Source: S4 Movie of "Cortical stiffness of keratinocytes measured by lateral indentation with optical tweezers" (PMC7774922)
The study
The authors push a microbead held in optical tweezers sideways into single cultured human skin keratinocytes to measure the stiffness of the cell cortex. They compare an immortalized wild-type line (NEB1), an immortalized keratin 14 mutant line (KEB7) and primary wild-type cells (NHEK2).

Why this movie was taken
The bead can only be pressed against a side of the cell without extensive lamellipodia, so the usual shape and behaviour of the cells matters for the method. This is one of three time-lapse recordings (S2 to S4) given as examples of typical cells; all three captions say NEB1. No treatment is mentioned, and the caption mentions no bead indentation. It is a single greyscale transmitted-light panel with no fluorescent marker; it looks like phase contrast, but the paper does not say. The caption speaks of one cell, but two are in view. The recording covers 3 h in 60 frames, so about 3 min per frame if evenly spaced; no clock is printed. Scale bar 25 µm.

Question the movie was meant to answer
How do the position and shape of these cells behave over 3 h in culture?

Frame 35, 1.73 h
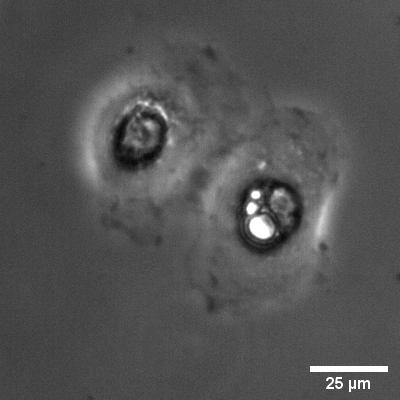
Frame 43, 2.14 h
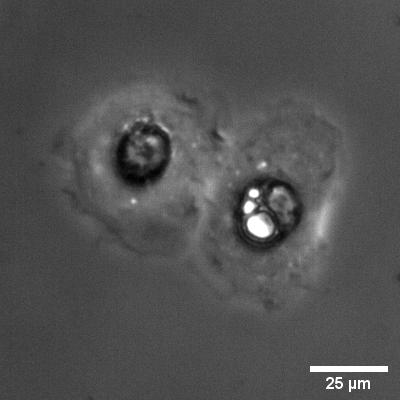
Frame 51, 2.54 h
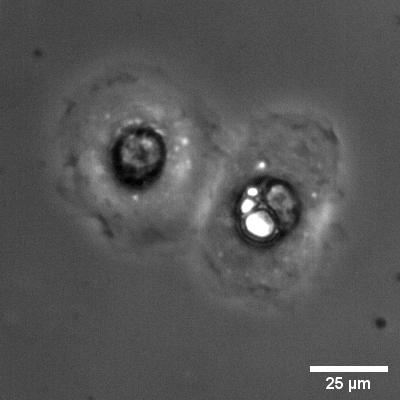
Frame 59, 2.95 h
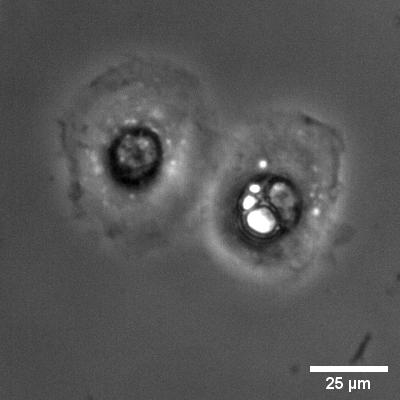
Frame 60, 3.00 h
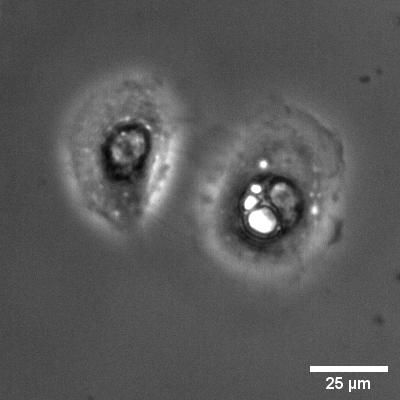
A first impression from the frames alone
Ruffles vanish around the whole cell in the same interval as the contact-side collapse. Seen: between the last two frames the neighbour-facing lamella withdraws by roughly 10 µm, and ruffles on the opposite, free margin also disappear, leaving a smooth teardrop. The rounder cell keeps its outer ruffles. Local contact inhibition alone would be expected to act mainly at the contact (established). Inference: a cell-wide switch, such as a calcium or RhoA pulse, membrane-tension change or stress response, may have acted. Because it is the last frame, recovery cannot be seen.

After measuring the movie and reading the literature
Touching skin cell abruptly pulls in and smooths
In the last interval of a 3-hour film, one of two touching skin cells abruptly pulled its edge back from its neighbour and lost the dark ruffled line around its free rim, while the neighbour kept its ruffles; why it did so cannot be told from the film.

What cannot be tested comes first. This is 1 event in 1 of 2 touching cells, on the last frame of a label-free film with about 3 min between frames. There is only 1 touching pair, no reporter and no continuation. So neither the cause nor a calcium or RhoA switch can be tested.

What is seen is real. In frames 59 to 60 the left keratinocyte, until then broadly spread with a scalloped dark edge, becomes a smooth teardrop with a bright rim. Its frame-to-frame change is 3.29 times its recent median, the largest among the 4 cells measured, while focus, position and light are steady. The neighbour's texture changes by an ordinary one-frame amount; a doubled or tripled interval remains possible.

Four ruffle measures did not pick out frame 60, because granules and halo edges swamp them. A fifth, chosen afterwards, asks how much of the margin carries a dark line: the left cell's free side falls from 0.90 to 0.19, lower than all 29 earlier frames scored, at three thresholds, while the neighbour's free side goes from 0.23 to 0.32. It cannot separate ruffle loss from thickening that brightens the rim, and single sectors had lost their line before. The simultaneous loss all round is what stands out.

The withdrawal is uneven: about 12-20 um beside the neighbour, about 5 um at the top, and hardly any at the far left, where the edge smooths in place. The nucleus jumps about 2.5 um away from the neighbour, which itself moves about 0.4 um.

I earlier read a brightening contact side as a forewarning. After correcting for a light step, it is equally bright in frames 33-35 without any collapse, so it does not support staging.

The preferred reading, at about 45%, is contraction with release of the contact side. Contact-built tension and sudden recoil are known in fly hemocytes and neural crest, and such release could affect the far side without a signalling switch. Against it, the partner hardly recoils, and HaCaT pairs do not separate rapidly. Spontaneous contraction is close behind (35%): S2's isolated cell contracts abruptly, up to 2.07 times its recent median, though with some ruffles or spikes left.

The source paper's searched text and opened figures do not mention the event. The nearest paper opened, PMC4398973, describes contact-induced lamellar contraction in both partners; what is left as new is a one-sided case in one human keratinocyte with smoothing of its free rim. I score it low as a new case of a known kind.

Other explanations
(a) Spontaneous whole-cell contraction unrelated to contact, about 35%. For: S2's isolated cell contracts abruptly; protrusion cycles and contraction pulses are known elsewhere. Against: S2 keeps part of its ruffles and its largest change is 2.07x v 3.29x; here withdrawal is biased to the contact.
(b) External stress or end-of-run handling, about 12%. For: last frame. Against: field, focus, light steady; the neighbour keeps its ruffles. One-cell sensitivity not excluded.
(c) Start of mitotic rounding or death, about 5%. Against: nucleus visible, no blebs, not round; movie ends.
(d) Splice, long gap or focus artefact, about 3%: checks negative, though a doubled or tripled interval is possible and would make the event less abrupt, not absent.

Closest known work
Nearest: PMC4398973 (opened in passages): colliding Drosophila hemocytes build lamellar tension, then retract suddenly with the cell body moving back; it names contact-induced lamellar contraction (type 1). Same: contact, sudden retraction, backward body shift. Differs: partners retract together; not keratinocytes. Left as new: 1 human keratinocyte in which only one partner retracts and the free rim smooths as well.
PMC5988567 (opened): tension across neural crest contacts breaks them; protrusions form at the free edge, not lost.
PMC4761371 (review, opened): RhoA on and Rac1 off at the contact, Rac1 on at the free edge.
PMC6589087 (opened): HaCaT pairs do not separate rapidly; HT1080 do from HaCaT.
PMC4058079 (opened): EphA-Vav2-RhoA contact repulsion in prostate cancer cells; myosin block did not stop it.
PMC3914813 (opened): model of lamellipodium formation and collapse without contact.
PMC13646499 (abstract only): subcellular RhoA contraction pulses.

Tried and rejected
Area masks merged cells and halos (5992 to 5694 um2). High-pass count, azimuthal roughness, black-hat score and its normalised form did not isolate frame 60. Only the fifth, dark-margin measure did; it was chosen after the others and after seeing the frames, with the neighbour as within-frame control. My earlier claim that contact-side thickening forewarned the event is withdrawn as non-specific. Focus, drift and light rejected.

